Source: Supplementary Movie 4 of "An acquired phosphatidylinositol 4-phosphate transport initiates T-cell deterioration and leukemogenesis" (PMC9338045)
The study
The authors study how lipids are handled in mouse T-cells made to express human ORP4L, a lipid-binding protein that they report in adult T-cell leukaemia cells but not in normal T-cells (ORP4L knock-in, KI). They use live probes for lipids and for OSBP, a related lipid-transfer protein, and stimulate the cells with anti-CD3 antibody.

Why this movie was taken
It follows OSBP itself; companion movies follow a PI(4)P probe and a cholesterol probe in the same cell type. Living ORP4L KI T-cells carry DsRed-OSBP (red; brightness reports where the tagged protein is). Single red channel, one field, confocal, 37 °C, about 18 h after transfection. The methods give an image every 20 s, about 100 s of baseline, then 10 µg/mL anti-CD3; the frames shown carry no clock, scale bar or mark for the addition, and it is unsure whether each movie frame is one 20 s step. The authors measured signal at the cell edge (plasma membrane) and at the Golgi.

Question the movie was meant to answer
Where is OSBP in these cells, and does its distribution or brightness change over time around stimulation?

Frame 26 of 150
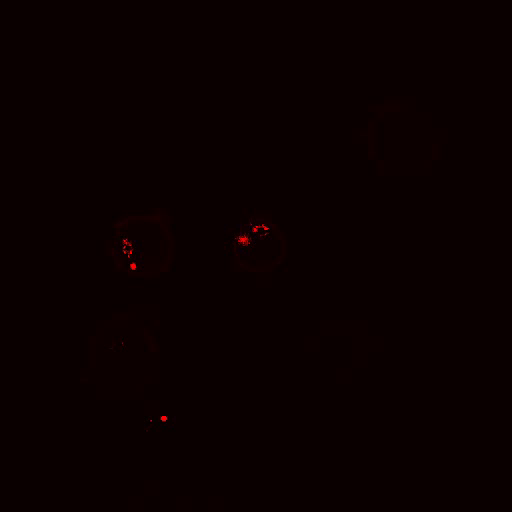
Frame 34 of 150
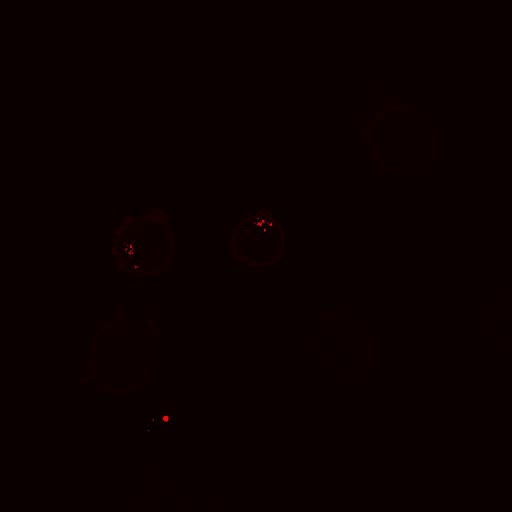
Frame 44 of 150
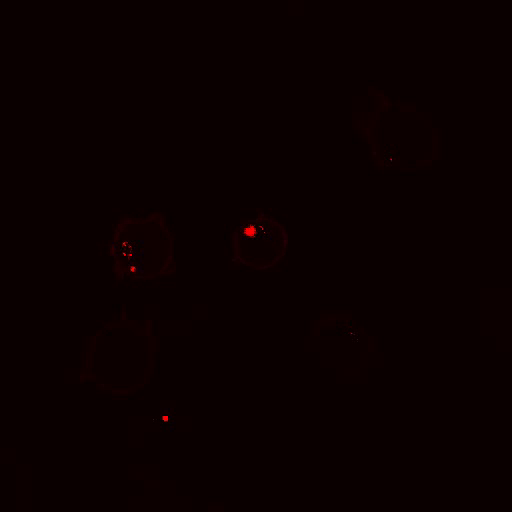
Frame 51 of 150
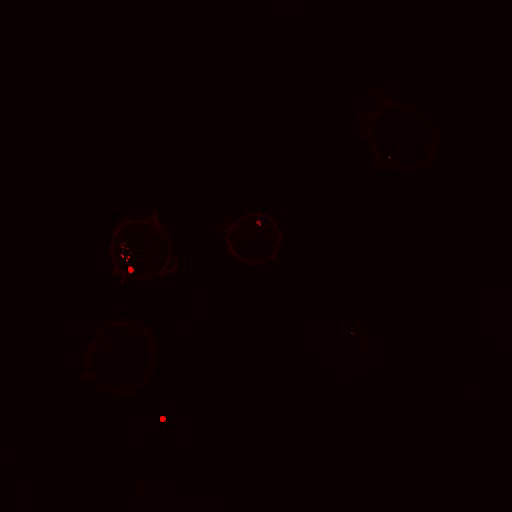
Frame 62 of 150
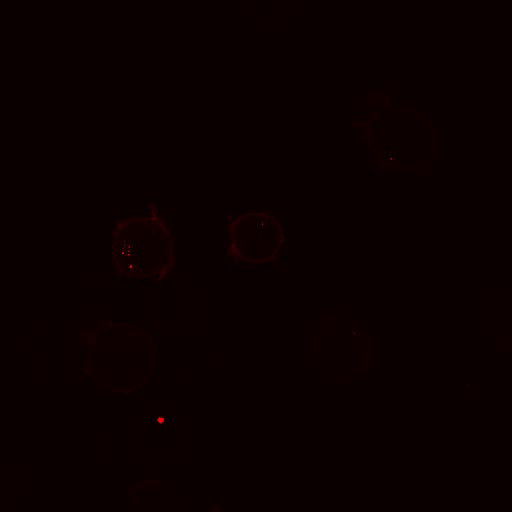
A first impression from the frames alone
One slow, reversible wave of edge signal shared by every cell, opposite in phase to the companion PI(4)P probe. Seen: rims rise smoothly about sevenfold to frames 97-101 and then fall back, with a similar proportional rise in poorly labelled cells and nearly constant outline size. The notes record that the companion PI(4)P-probe edge signal is low during most of this rise. Established in other cells: OSBP's PH domain binds PI(4)P, and OSBP consumes it. Inference: edge OSBP could be consuming PI(4)P rather than being recruited by a rise in it, or could be held by VAP-dependent ER contacts or another lipid. A caution: rims also look thin and crisp near the peak and broad and hazy near the start and end. A plane passing through the steepest membrane would give that, even with modest change in radius. Bleaching may also distort the companion probe's course.

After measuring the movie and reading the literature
Lipid carrier's round trip to cell edge
In this one movie the lipid-transfer protein OSBP brightens at the edge of all five measured T-cells and fades again, with Golgi spots clearly doing the reverse in two or three of them; the paper already plots this round trip, though part of the return comes in sudden jumps shared by several cells.

OSBP normally sits at the Golgi. In these ORP4L-expressing T-cells the authors propose that anti-CD3 sends it to the plasma membrane with PI(4)P, and that it returns as cholesterol reaches the Golgi. The first reader saw a shared wave at the cell edge and suggested that OSBP consumes PI(4)P there, or is held by VAP-dependent contacts.

What cannot be tested comes first: there is one OSBP movie, one field, no inert marker, no z-stack and no unstimulated control. 

The wave is in the pixels of 5 of 5 cells measured, peaking at frames 98-101 with correlations of 0.97-0.99. The rise is about 4.5-5 fold in the three cells with a usable baseline, not seven. In the two cells where geometry could be measured, radius changes by a few percent while width-integrated signal rises about fourfold, so sharpening alone does not explain it. The haze at both ends is largely compression. Golgi spots run opposite to the rim strongly in 2 of 5 cells, weakly in a third.

Several measurements go against a purely biological wave. In-plane signal rises even in cells with almost no Golgi spots to lose. All five cells lose 24-34% of signal in one frame at 118. Golgi spots rise together at frame 121, well above noise in 3 of 5 zones. I infer a refocus or an acquisition cut; a search for periodic keyframes found none. About half of the fall precedes these steps, so they do not create the reversal, but its timing should not be read from these frames.

The companion PI(4)P probe is lowest near frames 55-58 and recovering by frame 100 in 3 of 3 cells. OSBP thus peaks during recovery, provided the movies share a clock, which is insecure.

The paper already contains the finding. Its text describes the outward move and the return. Fig. 3b appears to show this very cell, and Fig. 3c plots edge OSBP, Golgi OSBP and edge PI(4)P with the same offset. VAPA loss or FFAT deletion leaves translocation intact; losing ORP4L binding blocks it, as does the OSBP inhibitor OSW-1. OSBP knockdown stops PI(4)P recovery. In HepG2 and 293T cells OSBP does lower edge PI(4)P, so consumption is plausible elsewhere but disfavoured here. OSBP and PI(4)P waves are known at the Golgi.

Verdict: a published wave, probably mostly real, overlaid by technical steps. The consumption reading is not supported.

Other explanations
1. Edge OSBP consumes plasma-membrane PI(4)P (first reader). Needs two-colour imaging: not available. For: PI(4)P is low for much of the rise (3 of 3 cells); OSBP knockdown raises edge PI(4)P in 293T and HepG2. Against: PI(4)P is climbing in 3 of 3 cells at the OSBP peak and in Fig. 3c; in knock-in T-cells OSBP knockdown prevents PI(4)P recovery (Fig. 3d). About 6%.

2. VAP-dependent ER contacts hold OSBP at the edge. Against: VAPA knockdown and FFAT-deleted OSBP still translocate (Fig. 2k,l). About 3%.

3. Focus or plane change makes the whole wave. For: shared jitter, steps at 118 and 121, in-plane signal not conserved, Golgi and rim opposite. Against: constant radius and half-width with a fourfold integrated change (2 cells); blots do not depend on focus. About 15% as main cause; about 60% as cause of part of the fall.

4. Laser, gain or display change. For: rims and interiors scale together. Against: Golgi spots go the other way in A and B; F's bright spot does not scale up. About 6% as sole cause.

5. Codec or black clipping: explains absent rims before 26 and blocky haze. About 90% as contributor, not as cause of the peak. A keyframe test found no regular refresh and no unusual dim-area change at 121 (rank 52 of 149), so a keyframe is less likely there; refocus or a cut remain.

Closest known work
PMC9338045 (source; opened): nearest. Same wave, same reversal, same offset from PI(4)P, apparently the same cell. Left as new: only the technical note that the movie has shared one-frame steps and a larger fold.
PMC10279916 (overlapping topic; keyword passages opened): OCRL moves from Golgi to plasma membrane on anti-CD3 in an ORP4L-dependent way; different cargo.
PMC10664280 (keyword passages opened): OSBP and PI(4)P waves at the trans-Golgi, citing Mesmin 2017 for PI(4)P consumption; different membrane.
PMC10491111 (abstract in search only, not opened): other ORPs deplete plasma-membrane PI4P.

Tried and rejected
Ping-pong replay: early and late frames correlate at most 0.558, neighbours 0.876. Averaged or duplicate frames: not indicated (residual ratio 0.61-0.84; no zero difference). Sideways shift at 118: about 0.5 px; no break in outline similarity at 118 or 121. Keyframe at 121: no periodic refresh found. Corrected from my first draft: the 121 jump does not stand out in every zone, only in 3 of 5, and Golgi opposition is strong in only 2 of 5 cells. Widths in C-F unusable. Golgi totals saturate, so mass balance between Golgi and edge was not testable. Movie 3's PI(4)P rims fall from frame 1 with no plateau, so bleaching or trimming is possible and movie clocks may differ.

